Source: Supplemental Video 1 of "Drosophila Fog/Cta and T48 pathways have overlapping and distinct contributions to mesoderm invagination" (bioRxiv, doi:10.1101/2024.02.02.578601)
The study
The authors film early Drosophila embryos, from cellularization into gastrulation, and compare controls with cta and t48 mutants. They ask what each of these two signalling pathways, which act upstream of Rho1 and myosin II, contributes to myosin behaviour and cell shape change in the ventral mesoderm.

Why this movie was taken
It is the control, to be set beside movies of cta mutant embryos carrying the same number of marker copies. The living embryo is mounted ventral side up and carries two copies of sqh::GFP (myosin II, green) and one copy of Gap43::mCherry (cell membranes, magenta). It is a single panel; each frame is a confocal maximum-intensity projection of the apical surface of ventral mesoderm cells. Frames are 28.5 s apart (118 frames), played at 3 frames per second. No clock is printed. Scale bar 10 µm. The movie's identity rests on the file's caption number and order; the frames carry no genotype label.

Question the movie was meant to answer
In a control embryo, how do myosin, cell outlines and cell behaviour at the ventral surface change over time?

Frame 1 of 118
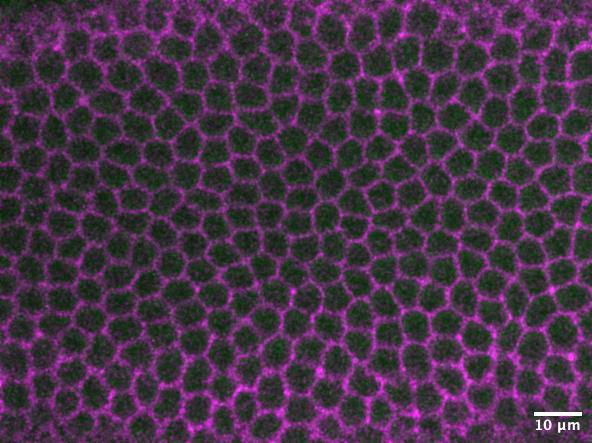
The ventral epithelium of this early *Drosophila* embryo is a single sheet that has not yet begun to fold. It includes the prospective mesoderm and probably, on its flanks, cells that will stay outside, but nothing yet tells them apart. Gap43::mCherry outlines each cell's plasma membrane, and sqh::GFP reports myosin II through its regulatory light chain. From other work, Twist and Snail give mesoderm cells their fate. Secreted Fog, acting through GPCRs and the Gα12/13 protein Cta, and the transmembrane protein T48 then help bring RhoGEF2 to the apical side. RhoGEF2 activates Rho1, and Rho kinase then drives myosin to assemble on the apical actin cortex. Pulsing, ratcheted contraction of that network, pulling on adherens junctions, shrinks the apices and helps bend the sheet into a furrow. This control sets the normal timing and pattern against which loss of Cta can be judged.

For now the apical surface is mechanically quiet. Myosin is only a faint, even haze inside the outlines, with no medial foci or fibres, so the apical contractile network has not assembled. The apices are rounded polygons roughly 6–8 µm across, without a ventral band of smaller or stretched cells, as expected if tension is still low and balanced. The embryo is probably in cellularization; myosin at the deeper furrow tips would lie outside this apical projection.

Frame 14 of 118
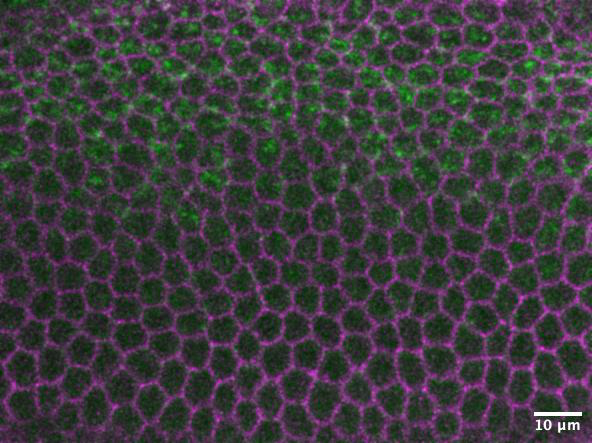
The prospective mesoderm has begun to switch on its apical contractile machinery. Over about 6 minutes, myosin II goes from an even haze to isolated faint foci after about 2 minutes, then to foci in many cells from about 4 minutes on. These patches lie largely in the middle of the apices, with some near membranes. That fits Rho1 and Rho kinase activating myosin on the medial cortex, although neither is imaged here. The patches are still separate, with no supracellular network joining them.

Myosin-rich cells form a broad band, presumably along the ventral midline, that fades into neighbours with little myosin; those may be marginal mesoderm or lateral ectoderm. Within the band, some apices are now small or flattened along the band beside still-large ones, suggesting early, uneven constriction; curvature near the field's edge could add to the flattening. Cells outside it remain rounded, and no furrow has formed.

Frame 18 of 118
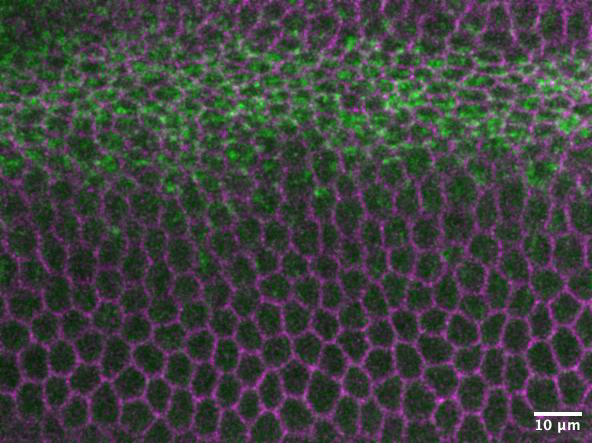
The prospective mesoderm has moved from scattered myosin activation to collective apical constriction in under 2 minutes. Myosin II foci brighten and crowd together as the apices carrying them shrink, so some of the gain is probably concentration of existing motor as well as new recruitment. The shrinkage is directional: many apices become narrow slivers lying along the band, having shortened mainly across it. In other work this anisotropy arises because tissue tension resists shortening along the anterior-posterior axis.

Low-myosin cells beside the band lengthen toward it, most clearly over the last minute, consistent with weaker neighbours being stretched by the contracting midline cells. Similarly stretched cells now appear on the far side too, nearer the field's edge, so curvature alone cannot explain the band's flattening, as I earlier allowed it might contribute. Myosin patches now nearly abut across cell borders, but continuous supracellular fibres are not clear, and no furrow is evident yet.

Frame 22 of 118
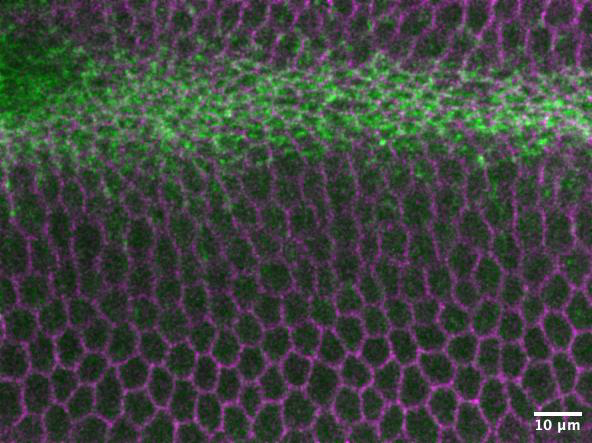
The prospective mesoderm is now contracting as a connected sheet. Over just under 2 minutes, the myosin-rich band narrows by roughly a quarter, drawing in from both sides. Separate medial patches of myosin II merge into a nearly continuous meshwork, with short strands along the band by the last minute. Overlap with crowded Gap43 outlines suggests neighbouring networks are linked through junctions, though apices are now too small to place each patch securely.

The pull reaches further into the flanks: several rows of low-myosin cells stretch toward the midline, while more distant cells stay rounded but begin to creep inward. Some marginal cells carry isolated myosin foci yet remain large or elongate, probably because their weaker contractility is overpowered by midline tension. The band's edge therefore sharpens as strongly and weakly contractile cells diverge in shape. This steady inward movement, without obvious relaxation, is consistent with ratcheting. No open furrow is evident, although slight inward bending could be hidden in the projection.

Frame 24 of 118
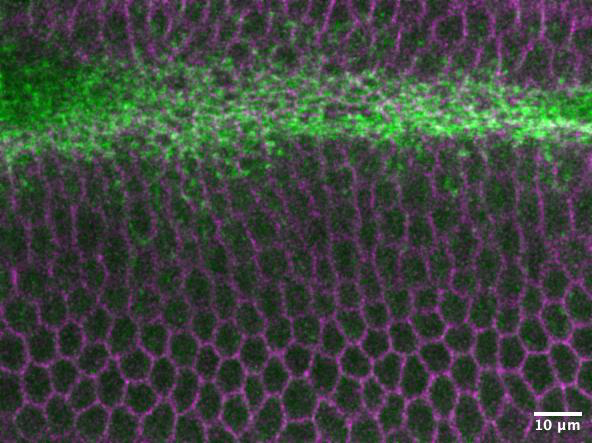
The contracting mesoderm keeps closing on the midline, and the flanks speed up as they follow it. In just under a minute, the myosin-rich band narrows by roughly 15% along most of its length, drawing in from both sides. One end leads, at about 12 µm across, while toward the opposite end the band is still about 16–18 µm wide. Contraction is probably not fully synchronous along the axis, although tissue curvature could exaggerate the difference.

At the narrow end, myosin II is packing into dense streaks parallel to the midline, especially along one margin. This suggests that the linked networks now bear tension along the axis, though piled-up membrane and motor at a bending edge would look similar. Myosin becomes smooth and Gap43 outlines fade just beside this streak, and also in the interior of the broad end. Apices may be tilting or sinking in both places; the projection cannot prove that a groove has formed.

Flanking cells on both sides lengthen further toward the band, consistent with being stretched by it, while distant cells remain rounded.

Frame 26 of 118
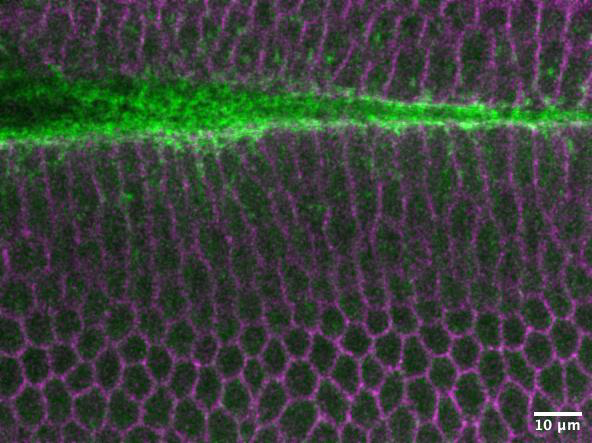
The mesoderm is very probably passing from apical constriction into invagination, as the contracted midline cells sink below the surface. In just under a minute the exposed myosin II band shrinks from about 14 to 8 µm mid-length and to about 5 µm at the narrowest end. Gap43 outlines disappear inside it, leaving smooth myosin between sharp margins rich in both markers, probably the lips of the furrow. The fading is therefore better read as apices tilting and leaving the apical projection than as lost contractility. The broad end also loses myosin from its interior while still wide, so it is probably deepening before its lips come together.

Flanking cells, especially on the far side, now reach the lips as long, parallel strips. More distant cells shift about 4 µm toward the midline yet stay rounded, as though carried along, and they are accelerating. In other work, this rapid folding follows a slower priming phase of constriction and no longer strictly needs actomyosin contractility (PMC8896829).

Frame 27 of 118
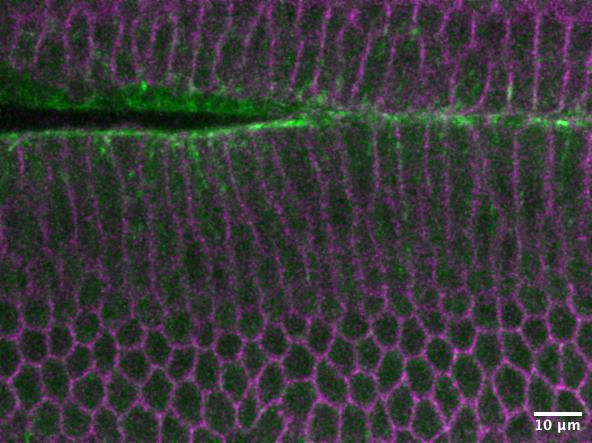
The mesoderm is now internalising, and a true furrow is open. In 28.5 s, the apices at the broad end drop out of the apical projection, leaving a gap up to about 5 µm wide, tapering along the midline, without myosin II or Gap43 signal. This confirms the earlier suspicion that this end was deepening while still wide. Myosin remains along the far wall, probably on tilted apices still lining the groove, so its loss from the centre more likely reflects sinking than motor disassembly.

Along the rest of the midline, the flanks have come together, reducing the myosin band to a patchy seam about 2 µm wide. The furrow mouth is therefore closing unevenly along its length. Stretched flanking cells now reach the seam from both sides. Rounded cells farther out move inward faster than at any time so far, nearly 4 µm in this one step, while largely keeping their shape. The whole sheet is being carried in, probably by the sinking mesoderm's pull. Lateral tissue may also push, since in other work the lateral ectoderm is under compression just before invagination (PMC9081377).

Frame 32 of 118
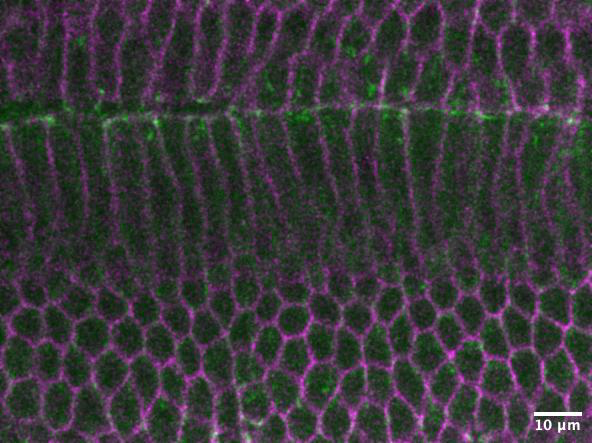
The mesoderm has largely left the surface, and the furrow is sealing into a ventral midline seam over about 2.4 minutes. The open gap closes quickest, mostly within the first minute; a narrow slit persists at that end. The thick myosin II band thins to a dim line with bright spots, many where membranes meet the seam. Most contractile apices are now probably too deep for the apical projection, so this decline cannot be read as myosin disassembly.

Flanking tissue keeps pouring in. On the near side, rounded cells advance roughly 10–15 µm toward a seam that itself hardly moves, slowing from about 7–8 to under 5 µm per minute. The strips between them and the seam stay about 30 µm long, so cells must be entering the fold, or tilting into it, as fast as others arrive. Some of the strips' length could be tilted lateral membrane. On the far side, shorter polygonal cells now sit near or at the seam where long strips had been, so stretched cells there have probably entered the furrow, relaxed, or both. Scattered myosin foci in seam-bordering cells form no new band, so these cells are probably being drawn along rather than constricting strongly themselves.

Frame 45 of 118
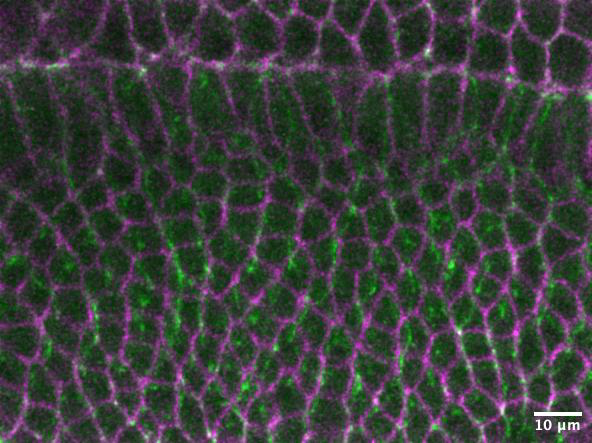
The germband starts to extend, as the lateral ectoderm builds its own contractile system. From about 2–3 minutes into this 6-minute interval, cells begin to slide along the anterior-posterior axis, probably toward the posterior. By the end they move about 6 µm per minute at one end of the field but only about 1 at the other, so the sheet lengthens by 5–6% per minute. Bulk drift would move both ends alike. The ectodermal cells do not elongate along the axis to match, which points to rearrangement.

Over the same time, rounded cells with little myosin II gain medial foci and junctional myosin. This starts farthest from the seam on the near side and spreads toward it. Junctional myosin favours edges running across the axis, and some align into chains several cells long, the polarity that drives intercalation in other work.

The sheet also converges: near-side cells travel about 30 µm toward the midline, while the seam drifts about 9 µm the same way, perhaps through tissue or whole-embryo rolling. Near-side strips shorten from about 33 to 18–20 µm as midline pull wanes, and rounded far-side cells come to border the slit as it closes.

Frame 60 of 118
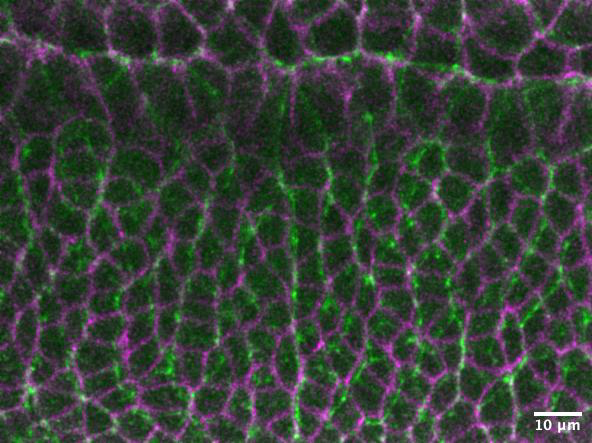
Germband extension runs on while the ectoderm organises scattered junctional myosin II into supracellular cables running across the midline axis. Over about 7 minutes the sheet keeps lengthening at 4–5% per minute, yet ectodermal cells stay only about 6–7 µm long along the axis. Most contacts that disappear are between cells lying side by side along the axis, and most new ones form between cells lying across it. This is the signature of intercalation.

The cables become longer and straighter, and the longest, in the last few minutes, spans roughly 50 µm. They now reach rows bordering the near-side strips, continuing the earlier spread toward the seam. Myosin at successive aligned edges probably links their tension, favouring junction shrinkage. Medial foci persist in many cells, so both pools are active.

At the midline, the near-side strips stop shortening at about 18–20 µm, but several widen along the axis from roughly 7–8 to 10 µm, about as much as the tissue lengthens. Passive stretch fits, since mesectoderm cells do not exchange neighbours in other work (PMC12951602); early mitotic rounding could add to it. Myosin brightens in segments along the seam late in the interval, suggesting local junctional recruitment after mesoderm internalisation rather than renewed apical constriction.

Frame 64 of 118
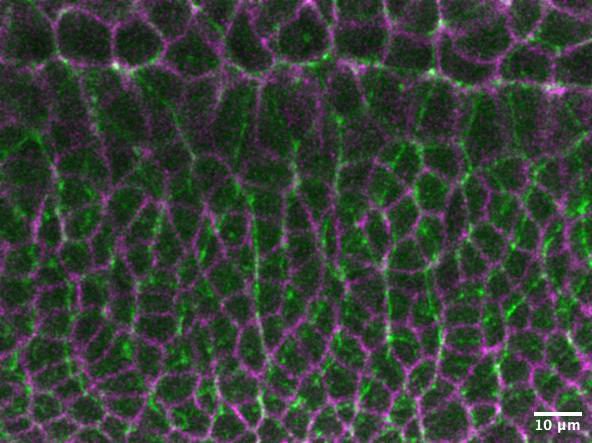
The germband keeps extending along the anterior-posterior axis, a little more slowly than before. In about 1.9 minutes, near-side cells slide the same way but unevenly, roughly 4 µm at one end of the field and 10–12 µm at the other. The sheet is therefore still lengthening by just under 4% per minute. In the ectoderm, two prominent myosin II cables also separate by about 2–3 µm. One neighbour exchange can be followed: two cells stacked across the axis touch for the first time, where the borders of the four cells around them had closed to a point. Active intercalation therefore contributes, and pull from the posterior may add to it.

The cables remodel as they travel. One straightens into a continuous line between the two, while the longest dims and kinks at its end away from the seam, so supracellular tension is probably being redistributed. Thin myosin lines now run along more borders between near-side strips, whose length holds steady.

The brighter seam myosin noted earlier largely breaks into spots, suggesting transient recruitment. Several far-side seam cells look rounder, consistent with approaching mitosis, but none divides.

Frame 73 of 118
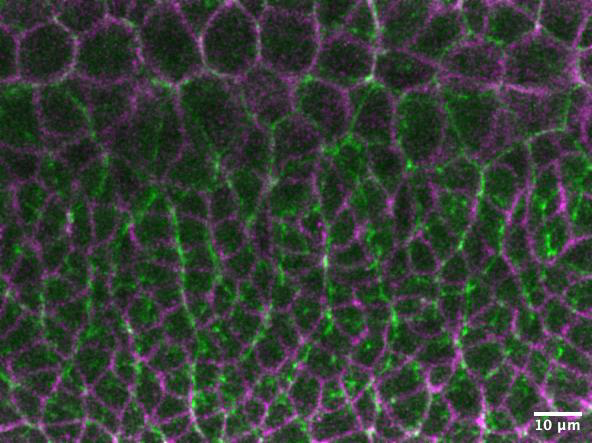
Germband extension continues, and the midline cells now settle into a joined epithelium. Over about 4.3 minutes, two prominent myosin II cables in the ectoderm travel roughly 15 and 13 µm in the same direction. Their spacing grows from about 27.5 to 30 µm, or about 10%, while the sliding slows. The differential motion supports true axial extension in addition to bulk flow. Along one cable, several borders briefly converge on a bright myosin spot, as expected if junction shrinkage is forming a rosette, although resolution into new contacts is not clear. Other cables break into shorter segments while new ones lengthen, so tension-bearing links are continually rebuilt.

At the midline, several near-side strips shorten into broad polygons roughly 12–17 µm long, and the straight seam becomes a zigzag of ordinary-looking contacts. These cells are probably mesectoderm recovering from stretch as the two sides integrate. Seam myosin is mostly confined to vertices. Far-side cells round and enlarge further, consistent with approaching mitosis, but none visibly divides.

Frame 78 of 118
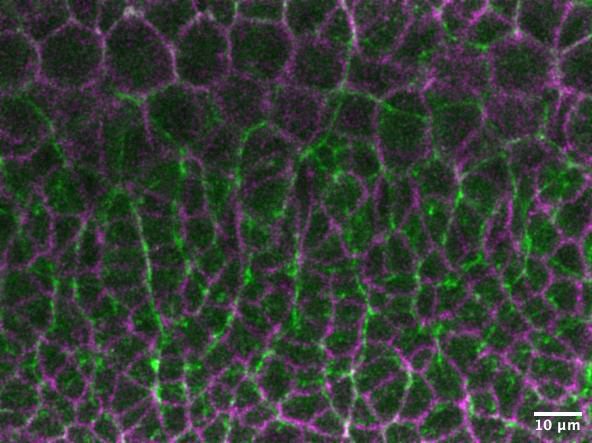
Germband extension continues at a lower rate, and the tissue goes on narrowing as it lengthens. Over about 2.4 minutes, cells slide roughly 8 µm along the axis at the leading end of the field but only about 4 µm at the other. That is a stretch of about 2% per minute, well under half the earlier peak. The two prominent myosin II cables separate only slightly, by about 1 µm. Across the axis the near-side ectoderm still closes up by about 3% per minute. Meanwhile, the seam moves about 2–3 µm toward a kink in the leading cable that barely shifts. This fits convergence by continued intercalation, though swelling of the far-side cells could push the seam the same way.

In the ectoderm, one junctional myosin line breaks into isolated spots within about a minute, while lines on either side become more continuous. Adjacent cells probably take turns bearing tension, with motor turning over as borders shorten or reorient.

At the midline, myosin curves along some near-side cell borders. Several far-side cells are now rounded, about 13–15 µm across, with little medial myosin, consistent with pre-mitotic rounding, but none divides.

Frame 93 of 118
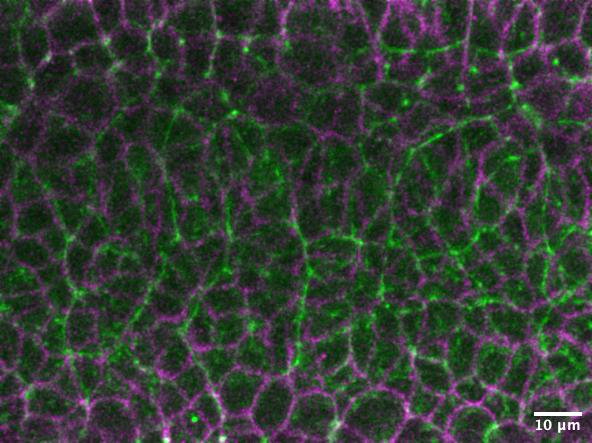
Cells beside the midline now divide, first on the far side. Within about half a minute, myosin II bars appear across cells in the row of enlarged rounded cells, and pinched, paired outlines follow, as expected for cytokinetic rings. The near-side row, formed from the former strips, begins to show bars about 1–2 minutes later, so the wave is staggered. By about 5 minutes smaller cells share borders with bright myosin spots, probably midbody remnants. This confirms the suspected mitotic rounding, although chromosomes are not imaged. Both rows flank the sealed midline, and many daughters lie side by side along the axis. This matches mesectoderm, which in other work divides once with an orientation that aids axis extension (PMC12951602).

Axial extension continues but slows to about 1% per minute: over about 7 minutes, two ectodermal cables slide about 16 and 11 µm the same way, and their spacing grows by roughly 10%. The longest cables dim or fragment, while more myosin appears on borders running along the axis, so planar polarity looks weaker locally. Myosin also forms long lines alongside the dividing rows, perhaps a tissue boundary. Far from the seam, near-side ectodermal cells round up, and from about 5 minutes the first myosin bars cross them, so ectodermal division has begun there.

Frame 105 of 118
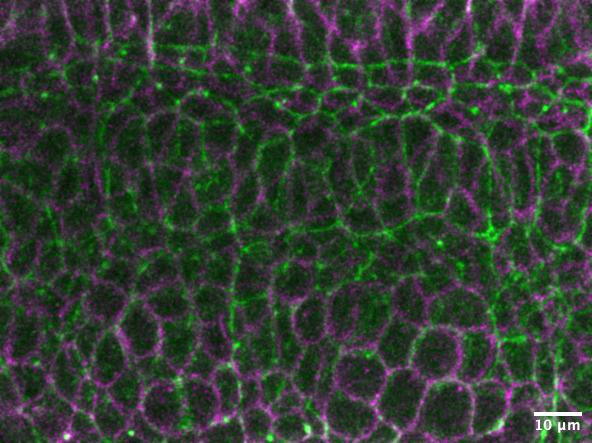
Cell division spreads through two tissues as germband extension comes to a halt in this field. Cells at both ends now slide about equally, 11–14 µm in nearly 6 minutes, so the tissue still flows but no longer lengthens overall. Two ectodermal cables do separate by a few percent, so some local stretching remains.

In the midline rows, probably mesectoderm, further myosin II bars cross enlarged cells within the first 3 minutes, and smaller cells with bright spots later occupy more of the rows toward the leading end. The division wave thus progresses along the axis. Far from the seam, near-side ectodermal cells round up over a wider area, and a few form myosin bars or become paired daughters. Extension may stall because intercalation is interrupted by division, or because its rapid phase is simply ending.

Long axial lines of myosin persist and extend beside the small midline cells, and the band they enclose narrows from roughly 17 to 11 µm where it can be matched. In other work, mesectoderm cells build such tense cables at their border with the ectoderm after dividing, which keeps the two tissues apart (PMC12951602). Cells on either side are elongated across the axis, possibly drawn toward the narrowing band.

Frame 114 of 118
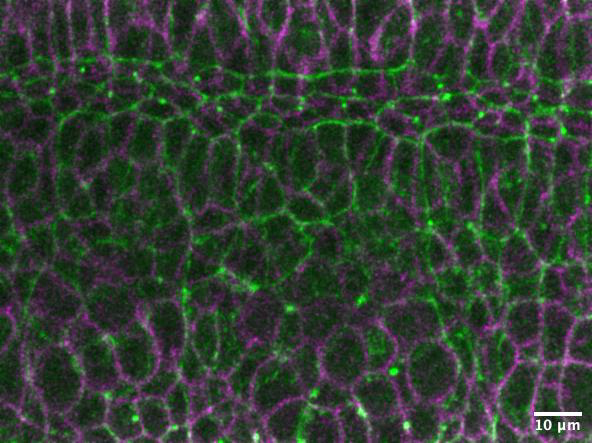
Cytokinesis now runs to completion in the near-side ectoderm. One rounded cell beside the trailing myosin II cable shows myosin along one edge after about a minute, a bar across it a minute later, and a compact spot between two round daughters by about 4 minutes. This is as expected for a ring constricting to a midbody. Other bars form nearer the seam about 3 minutes in and later resolve into spots, so the ectodermal division zone is widening toward the midline.

The two long cables persist beside dividing cells, the trailing one bending around them. They probably stay under tension and may keep compartment borders aligned, as in other work. They slide about 10 and 13 µm, but their spacing falls slightly, from about 53 to 50 µm, and cells across the field move by nearly the same amount. Lengthening therefore remains stalled, perhaps because rounding and division interrupt intercalation, while bulk flow continues.

At the midline, small cells with spots now fill most of the row, with no clear new bars, suggesting that division there is nearly finished. Axial myosin lines still flank them, about 11–12 µm apart, so narrowing has nearly stopped.

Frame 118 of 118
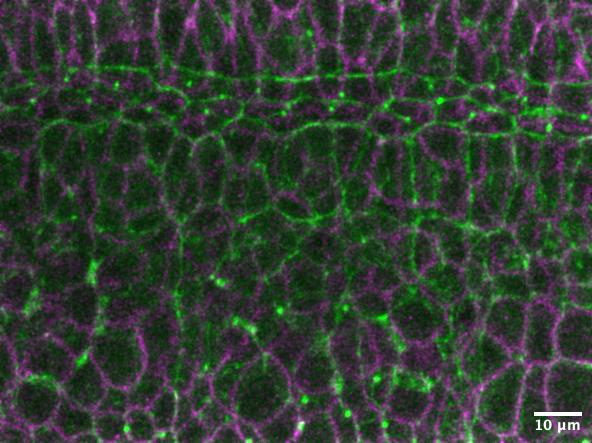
The near-side ectoderm now divides more broadly, while tissue flow slows. In the last 28.5 s, a large rounded cell beside the trailing cable gains a myosin II band across its middle, with paired outlines on either side, so the contractile ring assembles and begins to ingress quickly. A bar closer to the midline, clear after half a minute, shortens into small spots by the end, consistent with ring closure. Further bars appear on the leading side, in step with a widening mitotic domain.

The cables persist but slide only about 2–3 µm in 1.9 minutes, roughly half the earlier rate. Their spacing hardly changes, supporting the suggestion that extension has stalled here; division may contribute, though germband extension may simply be slowing.

Around the midline, axial myosin lines stay about 10–11 µm apart, probably still holding the rows straight. A new myosin streak at the row's trailing end could be a late division, so division there may not be quite finished.

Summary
The prospective mesoderm folds by assembling apical myosin II, linking it across cells and shrinking its apices. Genes and regulators upstream are known from other work. Myosin was a faint haze at first. Foci appeared after about 2 minutes and spread to many midline cells by 4–6 minutes. Apices then narrowed mainly across the band, stretching weaker neighbours by about 8 minutes. A nearly continuous meshwork formed by 10 minutes, and midline cells sank at about 11–12 minutes. The furrow opened unevenly and had largely become a seam by 15 minutes, while flanking cells poured in at up to 8 µm per minute.

Germband extension began at about 17 minutes, as the flanking ectoderm gained its own myosin. Lengthening peaked at about 6% per minute near 20 minutes, fell to 4% by 28 and 1% by 40, and had stopped in this field by about 44 minutes. Ectodermal cells did not elongate to match, and contacts were lost mainly along the axis and gained mainly across it, so intercalation was at work. Enlarged midline cells, probably mesectoderm, divided from about 37 minutes and ectodermal cells from about 42 minutes. Myosin lines then flanked the midline rows, and division was still spreading at 55.6 minutes.

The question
The movie answers this clearly for the ventral surface. Myosin II rises as separate, largely medial foci (frames 5–14), and apices constrict anisotropically (14–18). The foci then merge into a meshwork while flanking cells stretch (18–24). The band collapses and its cells leave the surface (24–27), followed by seam formation (27–32). Later frames add ectodermal cables and germband extension (from about 37) and division (from 79).

The answer is only partial below the surface: the projection hides furrow depth, and falling signal cannot separate internalisation from myosin loss. Pulsing and ratcheting were not resolved. One control cannot show what Cta or T48 contributes; that needs the matched mutant movies.

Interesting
1. The furrow forms unevenly along its length: one end narrows first, while the other stays broad and opens a gap (frames 24–27). Contractility or activation timing may vary along the axis. I am confident of the unevenness at the surface, but not of its cause, since tilt could contribute. Light-sheet imaging of several embryos could test this.

2. Long axial myosin lines flank the dividing midline rows, while the enclosed band narrows from about 17 to 11 µm (93–105). Tense cables of this kind are known at the mesectoderm–ectoderm border after mesectoderm division (PMC12951602); whether they cause the narrowing here is not shown. The pattern is clear; cell identity and tension are inferred. A single-minded reporter and laser cuts could test both.

3. Axial lengthening reaches zero at about frame 93, within minutes of the midline divisions (79 on) and the first ectodermal divisions (89 on), while the tissue still flows. Division may interrupt intercalation, or the rapid phase, about 30 minutes long in other work (PMC11081494), may simply be ending; its decline began well before any division. I have low confidence in causality. Tracking embryos lacking String/Cdc25, which block these divisions, would show whether extension lasts longer.

